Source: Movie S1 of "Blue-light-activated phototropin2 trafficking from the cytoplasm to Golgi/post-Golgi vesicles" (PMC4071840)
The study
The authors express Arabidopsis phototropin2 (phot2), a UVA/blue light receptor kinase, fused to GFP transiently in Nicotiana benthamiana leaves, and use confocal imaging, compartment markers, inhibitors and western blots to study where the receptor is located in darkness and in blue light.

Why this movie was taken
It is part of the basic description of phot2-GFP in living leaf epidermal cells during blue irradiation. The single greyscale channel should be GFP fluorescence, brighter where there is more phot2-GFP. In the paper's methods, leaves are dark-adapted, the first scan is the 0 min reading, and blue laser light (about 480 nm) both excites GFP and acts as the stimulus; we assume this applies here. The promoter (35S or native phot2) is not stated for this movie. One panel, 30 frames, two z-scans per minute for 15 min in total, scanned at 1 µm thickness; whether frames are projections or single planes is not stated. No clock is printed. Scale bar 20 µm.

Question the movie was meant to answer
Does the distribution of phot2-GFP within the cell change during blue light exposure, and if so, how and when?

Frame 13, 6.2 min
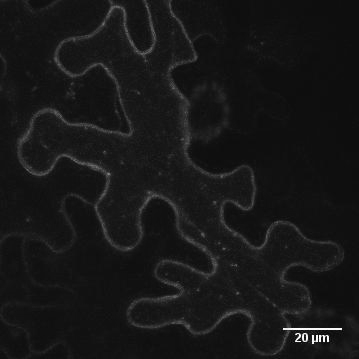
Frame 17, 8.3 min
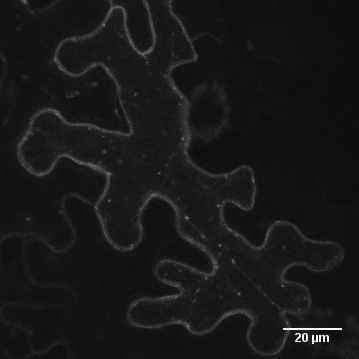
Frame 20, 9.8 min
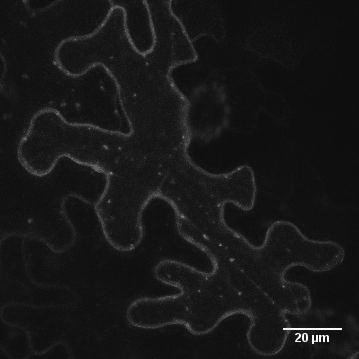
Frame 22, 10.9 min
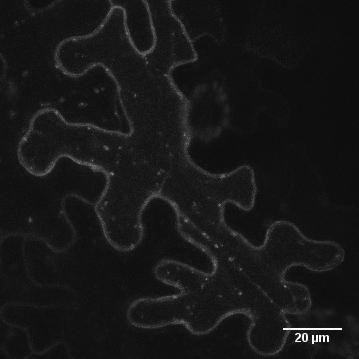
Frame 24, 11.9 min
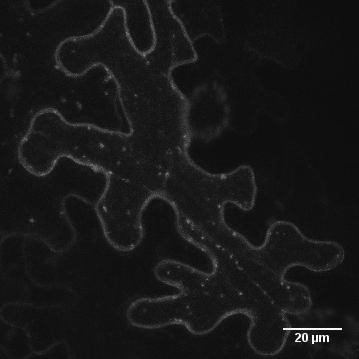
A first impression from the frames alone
One stretch of the cell edge thickens and brightens into a lasting patch during blue light. Seen: this edge is an even thin line at first, looks thicker and brighter by about 5.7–6.2 min, and is an irregular raised patch from about 9–10 min to the end, while most of the remaining outline stays thin. It outlasts the mobile puncta, which move away within a few scans. Inference: it could be a plasma-membrane domain gathering active phot2, a docking site where organelles pile up beside the wall, or a local thickening of cortical cytoplasm. A local relocation at the membrane would be a different response from the interior puncta and could involve more receptor.

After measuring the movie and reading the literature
Light receptor patch grows beside one cell wall
During 15 minutes of blue light, one short stretch of one leaf cell's edge gained a lasting glowing bump, with the new glow about 1 µm outside the cell's own bright outline; this may be organelles gathered at the wall, perhaps in the next cell, but what it is was not tested.

This is one patch, on one wall, in one cell pair, in the paper's only movie. No dark control, Golgi marker, red channel or z-stack exists, so dependence on light, identity and owner cell cannot be tested.

What is seen is solid. I traced both sides of the bright cell's outline and followed brightness across the edge in every scan. About 7 µm of edge near the corner widens from 3.5–4.5 to about 6 pixels and gains about 40% in signal. The rise is gradual and stands clear of all other left-outline stretches by frame 13, 6.2 min. Drift is below one pixel and the patch is unsaturated.

The first reader missed where the signal lies. The membrane ridge hardly moves or brightens; the added fluorescence is centred 0.85–1.0 µm outside it. None of 76 other windows on the traced sides has a comparable outer gain. A receptor domain in the bright cell's membrane should instead brighten the ridge.

Several measurements limit the story. By plain integrated intensity another stretch rose more, through signal elsewhere. A faint outer shoulder was there at the start. Lasting is not special: other spots persist 14–22 scans, and one at the nearby corner from about frame 5.

My best guess, about even odds, is a pile-up of phot2-labelled Golgi and post-Golgi bodies against the wall, perhaps in the neighbour, which forms its own puncta as bright as the patch. But the expected link fails: the patch and the puncta both rise with time, and detrended correlations are 0.09 (neighbour) and 0.14 (bright cell). A plastid is a serious rival: the patch ends near plastid size, 4.3 × 3.5 µm, plastids sit on walls in Figs 2, 3, 6, 7 and 8, and those in Fig. 3C appear yellow. Against it, the guard-cell-like ring in this movie is far dimmer than the patch.

All ten figures and supplementary Figs S1–S5 were opened; none follows such a patch. The paper reports puncta and no obvious decrease in membrane fluorescence. Bodies along edges in Figs 5A and 6B–D make a pile-up unsurprising. Beyond the source, the nearest cases are phot1 mosaics at the membrane and KAC1 clusters, which disperse in strong blue light. What is left as new is one site followed over time. A red channel, a Golgi marker and a z-stack would decide its nature; plasmolysis would show which cell owns it.

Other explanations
1. Plastid or nucleus at the wall, by autofluorescence or phot2 around it (about 22%). For: late size 4.3 × 3.5 µm is plastid-like; Figs 2, 3, 6–8 show plastids on epidermal walls, yellow in Fig. 3C, so signal in both display colours there; the guard-cell-like ring is visible in this grey channel. Against: ring single-frame 99th percentile is only 35–37 versus patch outer maximum 109; green is black in the BiFC controls (Fig. S5; settings may differ); no hollow rim; it widens in place.
2. phot2-rich domain in the bright cell's membrane (about 10%). Against: ridge gains about 8 of 75 units; the excess is 1 µm away.
3. Membrane outpocketing or paramural body (about 10%). For: continuous, outward. Untested.
4. Tilt, focus or local movement artefact (about 8%). For: a faint outer shoulder is present at the start. Against: ridge fixed, ring and background flat; starting shoulder of the patch ordinary (0.21, 56th percentile).
Bright-cell organelles under a sloping wall (about 15%) are counted within the 50% pile-up.

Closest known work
Nearest: PMC4071840 (source; opened): blue light sends phot2-GFP to Golgi/TGN/post-Golgi bodies in the same tissue, and Figs 5A and 6B–D show bodies along edges. Left as new: only that one stationary site was followed growing for about 12 min, on the outer side of a bright cell's membrane.
PMC4899458 (opened, passages): review; phot1-GFP aggregates into puncta and mosaics at the plasma membrane in blue light. Same: light-induced aggregation. Differs: phot1, across the membrane face.
PMC9237684 (opened, passages): YFP-KAC1 clusters at the plasma membrane in N. benthamiana mesophyll DISSIPATE in strong blue light. Same: edge clusters. Differs: protein, opposite response.
PMC6710648 (opened, passages): Marchantia phototropin moves to the chloroplast periphery, enhanced by blue light; relevant to the plastid rival. Differs: organism, timescale.
PMC5014152 (opened, passages): phototropin dimers near the membrane in N. benthamiana; no patch in passages read.

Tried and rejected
Whole-frame drift, saturation and focus change: measured, do not explain it. Simple membrane brightening as main cause: rejected. 'The only lasting structure': rejected. Puncta growth as evidence of shared origin: failed after detrending. Sliding along the wall: an early shift in outer signal (459 to 449.5) reflects the pre-existing shoulder; the excess itself stays at L448–450 from frame 8. Not used: longest dwellers in a check on the untraced top lobe; right-outline gains at R491–531, where the path cuts a lobe tip.

